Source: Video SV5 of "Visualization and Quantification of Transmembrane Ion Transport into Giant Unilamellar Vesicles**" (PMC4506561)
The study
The authors make synthetic, cell-free giant vesicles (POPC and cholesterol, 7:3) with a small-molecule anion carrier, a bis(thioureido)decalin, in the membrane, and develop a microscopy assay for chloride/nitrate exchange in individual vesicles.

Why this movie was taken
It is one of the runs in which a labelled lipid was added so that membranes could be seen along with vesicle contents. Green is lucigenin trapped inside the vesicles, a dye quenched by chloride (488 nm excitation). Red is lissamine rhodamine B-labelled lipid in the membranes (0.1 mol %, 532 nm excitation); several stacked bilayers give stronger red than one. Carrier loading is probably 0.01 mol %, but 0.04 % is possible. Single confocal fluorescence field. Inside and outside contain 225 mM NaNO3; NaCl (about 50 mM final outside) is added by microsyringe, in the general protocol 30-60 s after imaging starts. No clock or scale bar; frame interval not stated.

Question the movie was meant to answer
How does the lucigenin signal of each vesicle behave over time around NaCl addition, and does this relate to its membrane rhodamine signal?

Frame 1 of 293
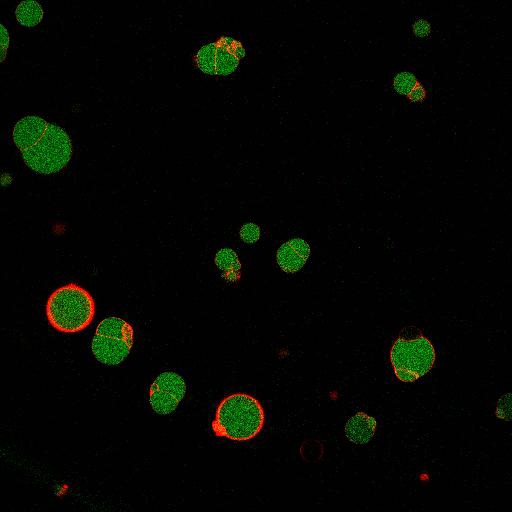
These are cell-free giant vesicles, each a POPC/cholesterol membrane enclosing sodium nitrate and lucigenin. Chloride crosses such a bilayer very slowly unaided, so the membrane carries a bis(thioureido)decalin, which binds an anion through its thiourea N–H groups and shuttles it through the hydrophobic core. Charge balance should make this an exchange: each chloride entering is paid for by a nitrate leaving, and entering chloride quenches lucigenin by collision. The experiment will ask how fast each vesicle dims after NaCl is added, and whether extra bilayers, reported by rhodamine-lipid, slow it.

The system now appears to be in its nitrate-only resting state, probably before the salt: lucigenin glows in nearly every lumen while the outside is dark, so the membranes are retaining the dye. The population is far from uniform. Two round vesicles have thick, intense rhodamine-lipid rims, implying stacked bilayers, whereas most have faint, thin ones. Many are compound, with lucigenin-filled compartments meeting at a shared membrane, so some internal compartments may receive chloride only through a neighbour. One faint ring and a bud on another vesicle contain almost no lucigenin, probably having leaked or sealed without dye. Starting brightness also differs, so each vesicle must be judged against its own baseline.

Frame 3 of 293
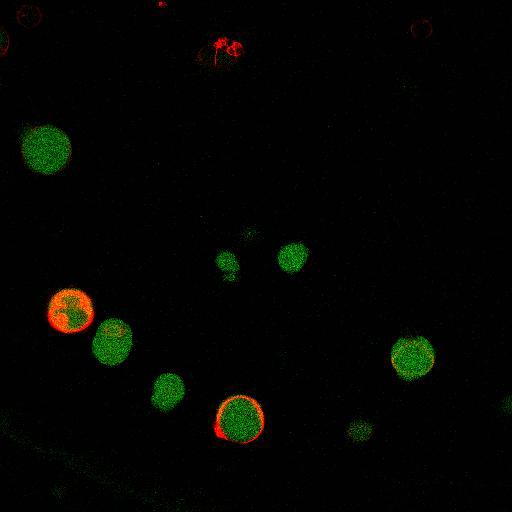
The vesicles are probably being disturbed mechanically rather than taking up chloride. Along one side of the field, a compound vesicle and two small single ones keep faint, thin rhodamine rims, and the compound one keeps its septum, yet their lumens have gone almost dark at once. Carrier-mediated quenching should follow each membrane's own rate, whereas here every lumen in one band of the field is lost together, while lumens elsewhere keep most of their signal. Because the image is built up line by line, a shift of the optical section during the scan explains that pattern better, though one frame cannot exclude quenching.

Other vesicles show the section moving too: thin rims and septa blur away, the smaller lumen of the large compound vesicle disappears beside its still-bright partner, and small vesicles fade or vanish. The shift cuts one thick-rimmed vesicle near its cap, where rhodamine-lipid lies in broad patches, suggesting its extra bilayers are unevenly stacked. Both thick-rimmed vesicles retain lucigenin, but so do thin-rimmed neighbours, so no lamellarity effect shows yet.

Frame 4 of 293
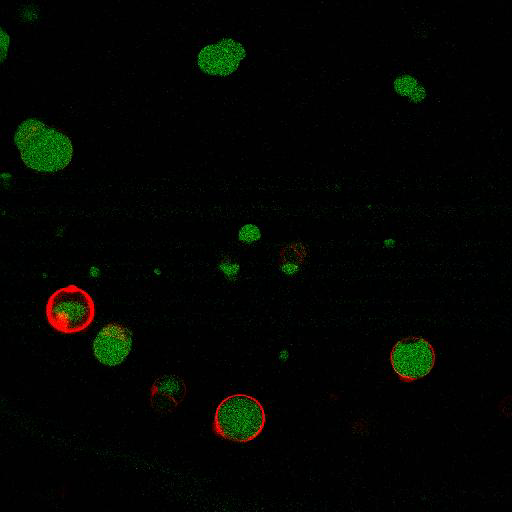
The vesicles have not taken up chloride: lucigenin glows at full strength again in the upper compound vesicle and the small upper-right pair, while their thin rhodamine-lipid rims have gone out of view. Chloride that had entered would keep quenching lucigenin while NaCl remained outside, and dye lost by leakage could not return this fast. The dimming more likely came from a disturbance of the optical section, perhaps from the microsyringe. Horizontal streaks, and a central vesicle dark above but bright below, suggest the section was still shifting during the scan.

The same caution covers the two-lobed vesicle lower down, whose lumens dim just as its thin rim and septum appear. The thick-rimmed vesicles still hold lucigenin. In one, the broad rhodamine-lipid patches become a continuous thick wall around a smaller glowing region. That could be a nested vesicle, but its dye reached the wall at the start, so a section that differed between the two signals is more likely. NaCl arrival and any lamellarity effect remain unestablished.

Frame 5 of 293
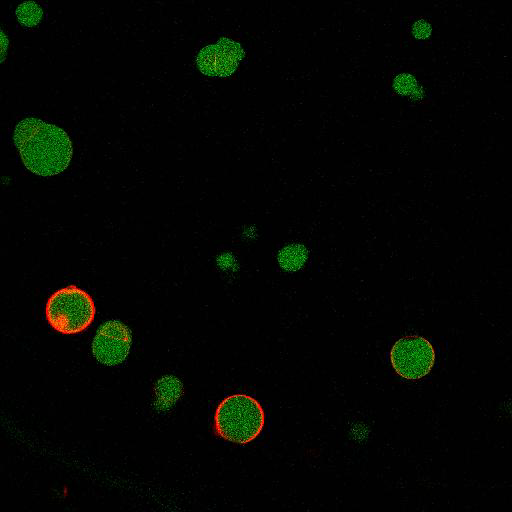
The vesicles are back near their resting state, with lucigenin unquenched, so there is still no sign of sustained chloride entry. The two-lobed vesicle, nearly dark in one lobe a frame ago, now glows in both, and the central vesicle that was half dark glows throughout. Recovery this complete supports a passing disturbance of the optical section rather than transport: with NaCl outside, the carrier would have no gradient to drive chloride back out. The membranes also came through intact, since septa are visible again in two compound vesicles. Small vesicles that fade or vanish here have probably just left the focal plane.

In the thick-walled vesicle, lucigenin again reaches the rhodamine-lipid wall, so its dark gap was probably part of the same disturbance. A bright membrane patch persists at one side, consistent with locally stacked or folded bilayers. Thick- and thin-rimmed vesicles alike retain their signal, so lamellarity remains untested.

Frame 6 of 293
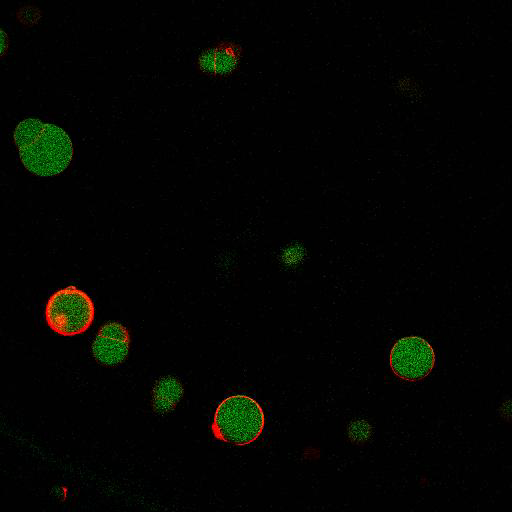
Most vesicles still hold unquenched lucigenin, so the population shows no general chloride uptake yet. The large compound vesicle, the right-hand vesicle and both thick-rimmed ones keep full, glowing lumens, with the membranes better resolved. The central vesicle instead shrinks to a small, soft-edged spot, its two small neighbours and the upper-right pair almost vanish, and a small vesicle lower down brightens. Exchanging chloride for nitrate one for one should barely change vesicle volume and cannot restore dye signal, so these opposite changes fit a shifted focal plane.

Two places are less clear. A small vesicle near the upper-left edge, and the bud of the upper compound vesicle, lose lucigenin while rhodamine-lipid remains visible. Quenching is possible, but similar dimming reversed earlier, so persistence must decide.

The lower thick-rimmed vesicle again clearly shows a dense lipid clump attached outside, as at the start, probably folded or stacked bilayers left from formation. Its rhodamine signal is therefore uneven, and the clump need not slow transport across the rest of the membrane.

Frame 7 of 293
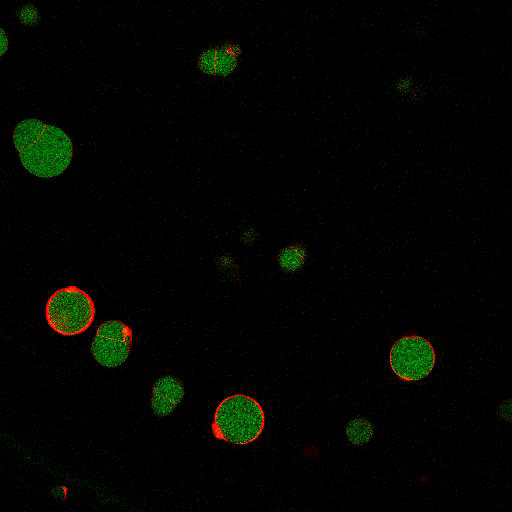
The vesicles still hold unquenched lucigenin, with no sign of general chloride uptake. The small vesicle near the upper-left edge, which I had left open as possible quenching, glows again, so its dimming was probably sectioning rather than transport. The bud of the upper compound vesicle shows only weak lucigenin and remains unresolved.

Several vesicles now appear to be cut nearer their widest plane, exposing more of their architecture. The lower two-compartment vesicle carries a dense rhodamine-lipid knot where its septum meets the outer membrane, probably folded bilayers left from formation. Its lower neighbour shows two lobes with a faint septum, and the central vesicle contains a short internal membrane, so both are probably compound too.

The thickest-walled vesicle keeps its diameter while its rim narrows and its inner patch fades. Oblique sectioning therefore exaggerated its wall, though the rim is still much stronger than on thin-rimmed vesicles, consistent with extra bilayers.

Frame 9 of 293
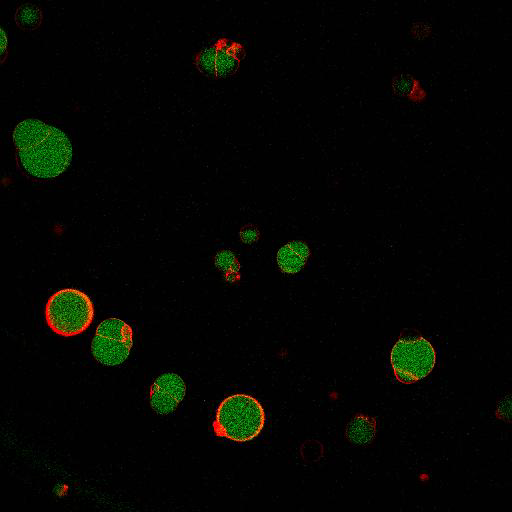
The vesicles remain intact and still hold largely unquenched lucigenin, so sustained chloride uptake is not yet evident. Little changes at first. Then the central vesicle sharpens and its two small neighbours reappear with lucigenin-filled lumens, a recovery that fits return to the focal plane rather than chloride leaving.

The right-hand vesicle shows a nearly dye-free bud on one side and a second membrane contour on the other, so it is compound. The bud and the faint empty ring lower down match the dye-poor structures seen at the start, so their darkness probably predates any quenching. The upper compound vesicle's bud resolves into a cluster of small rhodamine-lipid compartments, which could explain its weak lucigenin without transport.

In several small vesicles lucigenin stops short of the rhodamine-lipid outline. Dissolved dye should fill a lumen to its membrane, so the two signals may come from slightly different depths or moments, which could also explain the earlier dark lumens inside visible rims.

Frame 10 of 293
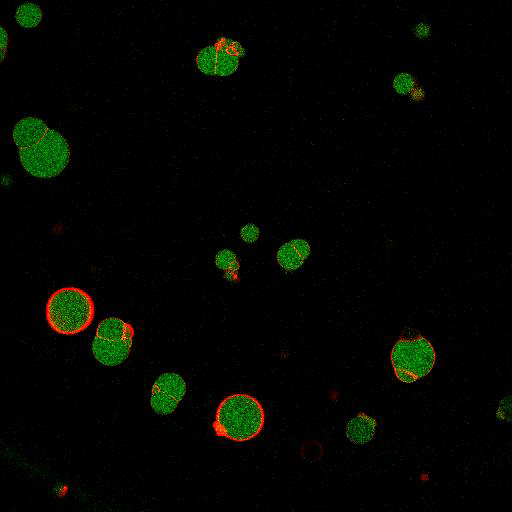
The vesicles are still at their nitrate-only baseline: lucigenin recovers wherever it had looked weak, so nothing yet points to chloride entry. In the small vesicles near the top and centre, the dye now fills the lumen out to the membrane. The upper-right vesicle that showed almost only rhodamine-lipid also glows. Recovery across separate vesicles in one frame supports a mismatch in depth or timing between the two signals, now largely gone, rather than chloride leaving.

Lucigenin also appears at the edge of the upper compound vesicle's bud, so at least one of its small compartments does hold dye, and its earlier weakness was partly sectioning. By contrast, the right-hand vesicle's bud and the faint ring stay nearly empty, consistent with dye lost or never trapped.

In the large compound vesicle, the septum is now a clear curve bulging into the larger compartment, perhaps reflecting slightly higher pressure in the smaller one. Thick rims persist on the same two vesicles, but lamellarity remains untested.

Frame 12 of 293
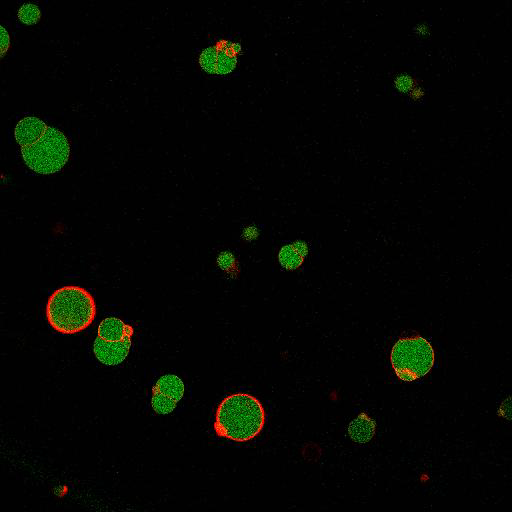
The thin-rimmed vesicles are probably losing water, the first sign that NaCl has reached them. The large compound vesicle, the right-hand vesicle and the lower two-compartment vesicle all contract, yet lucigenin in their lumens becomes about 5-10% brighter. Chloride entry would dim the dye, and a section sliding toward a cap would not brighten it, whereas added salt draws water out through the bilayer and concentrates the trapped dye. The thick-rimmed vesicles change little, so brighter illumination is not the cause. Some small vesicles also soften or dim, as do the upper-right pair, so a small shift of the section probably adds to this.

Water loss would also leave spare membrane, which fits the change in the two-compartment vesicle. A cleft opens at its septum and its upper compartment rounds up, ringed on nearly all sides by stronger rhodamine-lipid than the lower one, while its dense knot now encloses at least one small chamber holding some lucigenin. The upper compartment may be a separate vesicle pressed against its neighbour, in which case chloride passing between them would cross two bilayers.

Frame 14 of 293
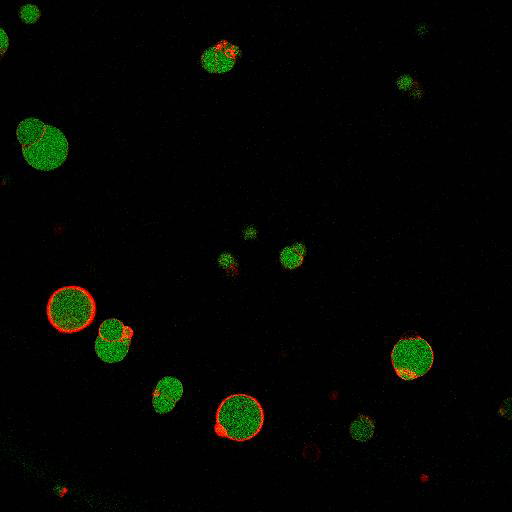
The thin-rimmed vesicles keep contracting, and their lumens are now about 5-25% brighter than at the start, so water loss to the added salt probably continues ahead of any net quenching. The two-compartment vesicle shows it best: both lumens shrink and brighten and the cleft at its septum deepens. Other small side chambers crumple, since the one at the base of the right-hand vesicle and the small ring beside the two-lobed vesicle become denser rhodamine-lipid. In other giant vesicles, hypertonic deflation likewise leaves excess membrane that folds into buds (PMC10859933). Small vesicles such as the upper-right companion also soften, so some drift of the section probably adds to their contraction.

Both thick-rimmed vesicles hold their width and brightness. They now look dimmer inside than several thin-rimmed vesicles, but all were similar at the start, so the difference comes from dye concentrating in the thin-rimmed lumens rather than from less trapped dye. In the large compound vesicle the smaller compartment stays somewhat dimmer than the larger across a closed septum.

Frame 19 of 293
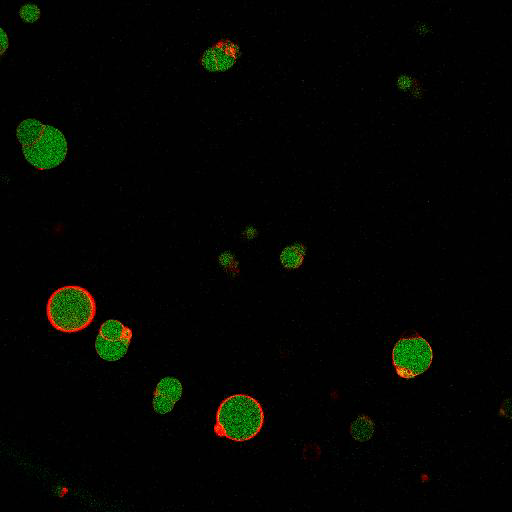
The smallest vesicles are probably starting to take up chloride while larger ones still lose water. The small lower-right vesicle loses over a third of its lucigenin, and the smaller lumen of the large compound vesicle nearly a fifth, while the adjoining larger lumen barely changes. Small lumens have more membrane per unit volume, so equal carrier flux would raise their chloride faster. The lower-right vesicle's edge is soft, so sectioning may exaggerate its loss.

The right-hand vesicle instead contracts further, to a radius about 9% below that before contraction began, and brightens, so its dye is still concentrating. Both thick-rimmed vesicles hold their diameter and brightness to within a few per cent. Earlier shifts of the section changed them together with the thin-rimmed ones, so a section shift alone is unlikely to explain this selective contraction.

The chamber at the base of the right-hand vesicle is now a dense rhodamine-lipid cluster with a little lucigenin, while its upper bud stays nearly dye-free. The large compound vesicle also gains a small rhodamine-lipid spot. Bright rhodamine therefore marks local clusters as well as multilamellar walls, so lamellarity is better judged from the rim away from them.

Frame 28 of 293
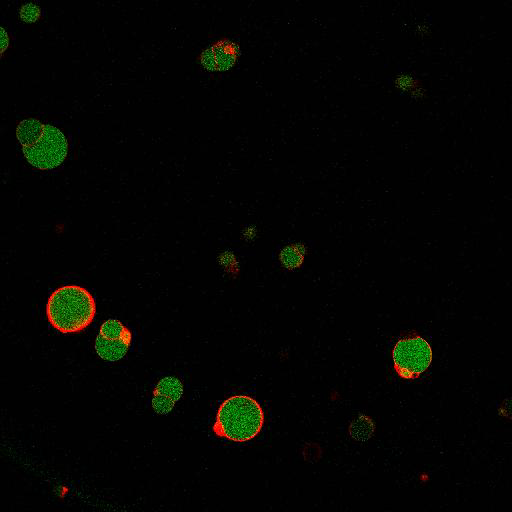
Chloride/nitrate exchange is probably now under way in all the faint-rimmed vesicles. Their lumens stop shrinking and lucigenin falls steadily: by about a quarter in the smaller lumen of the large compound vesicle, nearly a fifth in its larger one, about a fifth in the lower lumen of the two-compartment vesicle, and more in the lower lobe of the two-lobed vesicle than in its upper one. The small lower-right vesicle is already below half its starting level. The fading builds gradually at constant size and does not rebound, unlike the earlier disturbances, and unequal bleaching of adjoining lumens is unlikely.

The smaller lumens lead, as their higher membrane-to-volume ratio predicts, so the widening contrast inside the large compound vesicle mostly reflects different exchange rates rather than unequal trapped dye.

Vesicles with stronger rims lag. The right-hand vesicle and the strongly ringed upper lumen of the two-compartment vesicle have lost only about 5-10% since the last note and remain brighter than at the start, while both thick-rimmed vesicles show no loss. The upper lumen is small, so its delay already points to its membrane rather than its size.

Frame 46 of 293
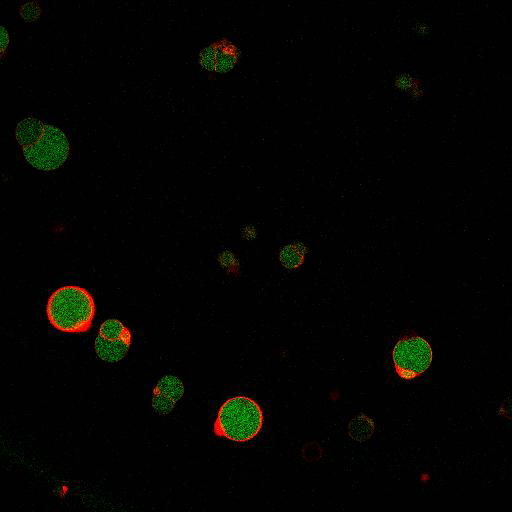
Chloride uptake now probably extends across the whole faint-rimmed population. Lucigenin is down to about 70% of its starting level in the large compound vesicle's larger lumen, 45% in its smaller one, and roughly half to two-thirds in the two-lobed vesicle and the lower two-compartment lumen. Sizes hold or grow slightly, so drifting out of section is a poor explanation. The small upper-left vesicle behaves differently: after fading slowly, it loses about two-thirds of its remaining signal within some ten frames while its membrane outline persists. A transient pore passing dye or chloride could do this, though the cause is not visible.

Both thick-rimmed vesicles instead contract by a few per cent and brighten slightly, probably losing water late through stacked bilayers. This also argues against uniform bleaching. A rhodamine-lipid mass gathers on the thickest-rimmed one, where a faint patch had shifted round its wall, so it may be a clump rotating into view or spare membrane.

Size and lamellarity separate here: the large faint-rimmed lumen fades while equally wide thick-rimmed ones do not, and the small, strongly ringed upper lumen outlasts its larger partner. The right-hand vesicle, with an intermediate rim, now fades slowly, by about 15%.

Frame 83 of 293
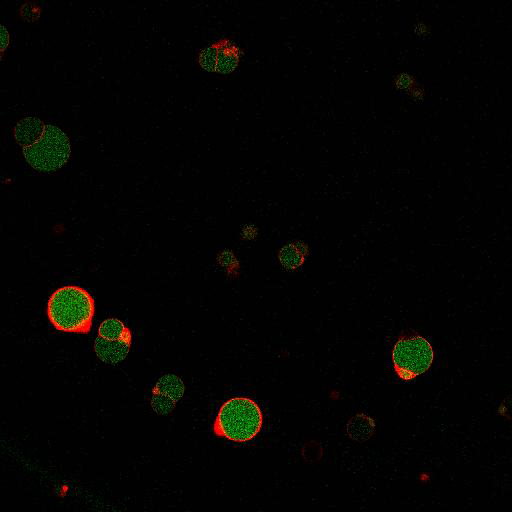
Chloride/nitrate exchange probably continues in the faint-rimmed vesicles as a slow, steady process. Lucigenin falls by a further quarter to a third in both lumens of the large compound vesicle, the lower two-compartment lumen and the two-lobed vesicle, and little remains in the small lower-right vesicle. Their membranes and septa persist and the lumens do not shrink, so quenching inside sealed compartments fits better than bursting.

The right-hand vesicle and the strongly ringed upper lumen each lose about a fifth, reaching three-quarters of their starting level. Bleaching cannot account for that, because the thickest-rimmed vesicle gains slightly over the same frames while contracting a little more. The other thick-rimmed vesicle has begun to lose signal, by several per cent, after its earlier rise. The rate therefore appears graded with rhodamine-lipid in the rim, although different carrier loading remains possible.

The compound vesicle's smaller lumen remains darker than its neighbour, consistent with its earlier and faster quenching. The lipid mass on the thickest-rimmed vesicle has grown into a prominent wedge.

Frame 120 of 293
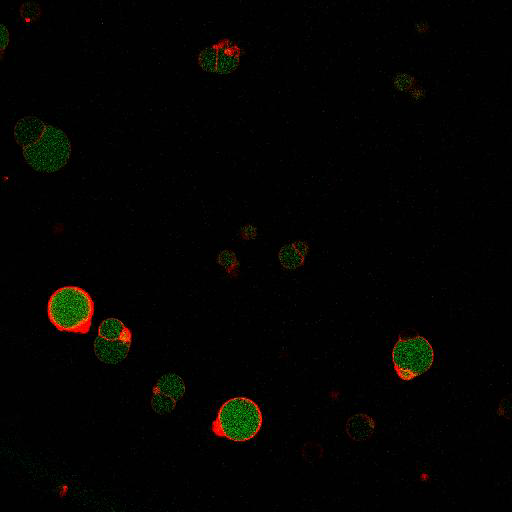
Chloride/nitrate exchange is probably slowing in the faint-rimmed vesicles. Over a similar number of frames to the last interval, lucigenin falls by about a sixth in the compound vesicle's lumens and a fifth or less in the lower two-compartment lumen and the two-lobed vesicle. Their outlines and septa persist, so the remaining dye is still enclosed. Exchange should slow as chloride inside approaches the roughly 50 mM outside, and because collisional quenching follows a Stern–Volmer relation, each further chloride also removes less signal. Some residual glow is therefore expected even at equilibrium, though these vesicles may not have reached it.

The strongly ringed upper lumen and the right-hand vesicle also lose about a sixth, reaching just over 60% of their starting level. The thickest-rimmed vesicle does not fade over the same frames, so this is transport rather than bleaching. The second thick-rimmed vesicle loses about 7%, so its stacked bilayers probably slow chloride without stopping it. The right-hand vesicle's dye-poor bud shows a clearer membrane outline, so it is probably a sealed compartment without dye rather than a quenched one.

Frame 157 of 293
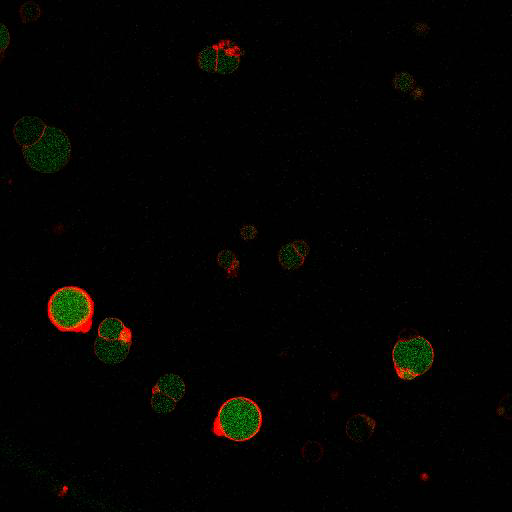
Chloride/nitrate exchange probably still creeps forward in every vesicle but the thickest-rimmed one, with no sudden step. Both lumens of the large compound vesicle lose a similar fraction, nearly a fifth, so the smaller one stays at about half its partner's brightness. The two nearly matched at the start, so most of that contrast developed during quenching. It need not mean different chloride, because the smaller lumen, away from its widest plane, may fill less of the section.

The two-lobed vesicle and the lower two-compartment lumen lose another tenth or so, and their rhodamine-lipid outlines and septa stay closed, so leakage remains unlikely. The strongly ringed upper lumen also fades slightly but still outshines its partner by more than half.

The right-hand vesicle falls to about 55% of its start and the second thick-rimmed vesicle to about 90%, while the thickest-rimmed one is unchanged and limits how much bleaching can contribute. Loss thus follows the ranking of rim rhodamine, as expected if extra bilayers slow entry, though uneven carrier loading could contribute.

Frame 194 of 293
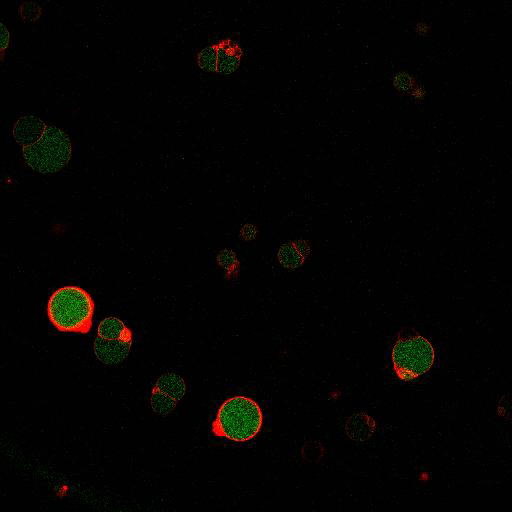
The faint-rimmed vesicles are probably approaching a plateau, with net chloride/nitrate exchange now very slow. Over this interval lucigenin falls by roughly a tenth in the compound vesicle, the two-lobed vesicle and the lower two-compartment lumen, leaving them at about a sixth to a third of their starting levels. Their outlines and septa persist, so the faint remaining glow is still enclosed dye, and equilibrium is not yet confirmed.

The two thick-rimmed vesicles differ from each other. The thickest-rimmed one is unchanged, at about its starting brightness, so bleaching is small; the other loses a few per cent more and stands near 80%. All these lumens began at similar brightness, so the present contrast reflects slower quenching rather than more trapped dye. With carrier in every shell, bilayers in series should slow entry, and the spaces between shells must gain chloride first. Almost no loss suggests many bilayers, or less carrier.

The right-hand vesicle and the strongly ringed upper lumen remain intermediate, at about half their starting level and still falling.

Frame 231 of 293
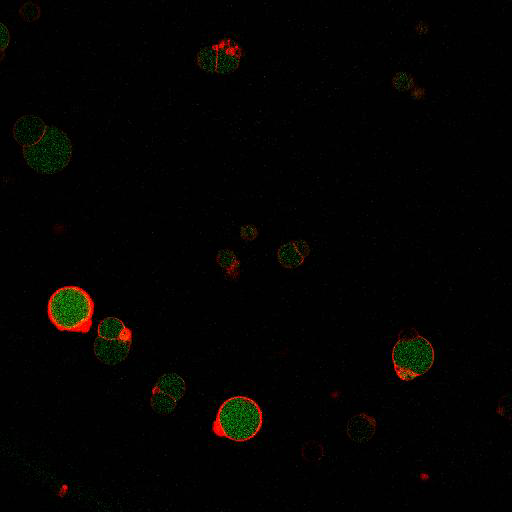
The faint-rimmed vesicles stay close to a plateau, with little net chloride/nitrate exchange left to see. Lucigenin in the large compound vesicle, the two-lobed vesicle and the lower two-compartment lumen falls by little more than the flicker between frames. Their septa remain closed around the residual dye, so they have not leaked or burst.

The slower compartments are still creeping forward. The right-hand vesicle and the strongly ringed upper lumen each lose roughly a tenth, and the second thick-rimmed vesicle a few per cent, while the thickest-rimmed one changes by about 2% at most, so bleaching explains only a small part. The upper lumen is informative because it borders a neighbour that has probably already taken up chloride, so chloride should be available on both its outer and shared sides. That it still outshines this neighbour suggests its own membrane limits entry, through an extra bilayer or less carrier. The ranking of vesicles is unchanged, with the thickest rhodamine-lipid rims still enclosing the least-quenched lumens.

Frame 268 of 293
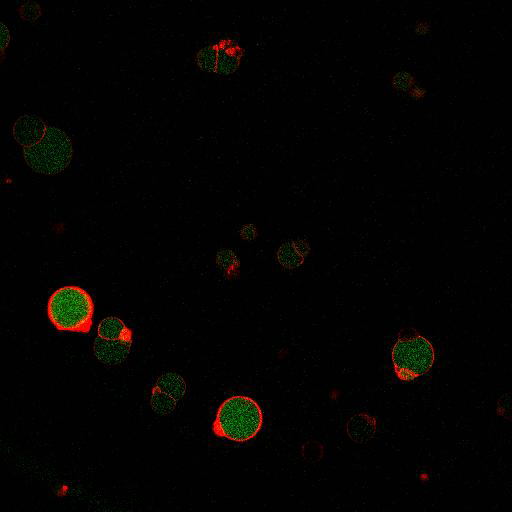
The vesicles are in a near-steady state, though the slower ones still drift down. In the faint-rimmed lumens, where changes hardly exceed the frame-to-frame flicker, chloride entry and exit are probably close to balanced: the carrier keeps shuttling anions both ways but produces little net quenching. The closed septa argue that the residual signal is dye still held inside.

The thick-rimmed vesicles remain the exception. If every lumen had equilibrated with the same outside solution, all should have lost a similar fraction of their starting signal, whatever dye they trapped. The thickest-rimmed vesicle has lost almost none and the other about a quarter, so both probably remain well short of equilibrium, consistent with chloride crossing stacked bilayers slowly. The right-hand vesicle and the strongly ringed upper lumen are intermediate, each at a little under half its start, and the upper lumen is still about 1.6 times as bright as its partner. Rhodamine-lipid intensity therefore follows the ranking broadly, without excluding differences in carrier loading.

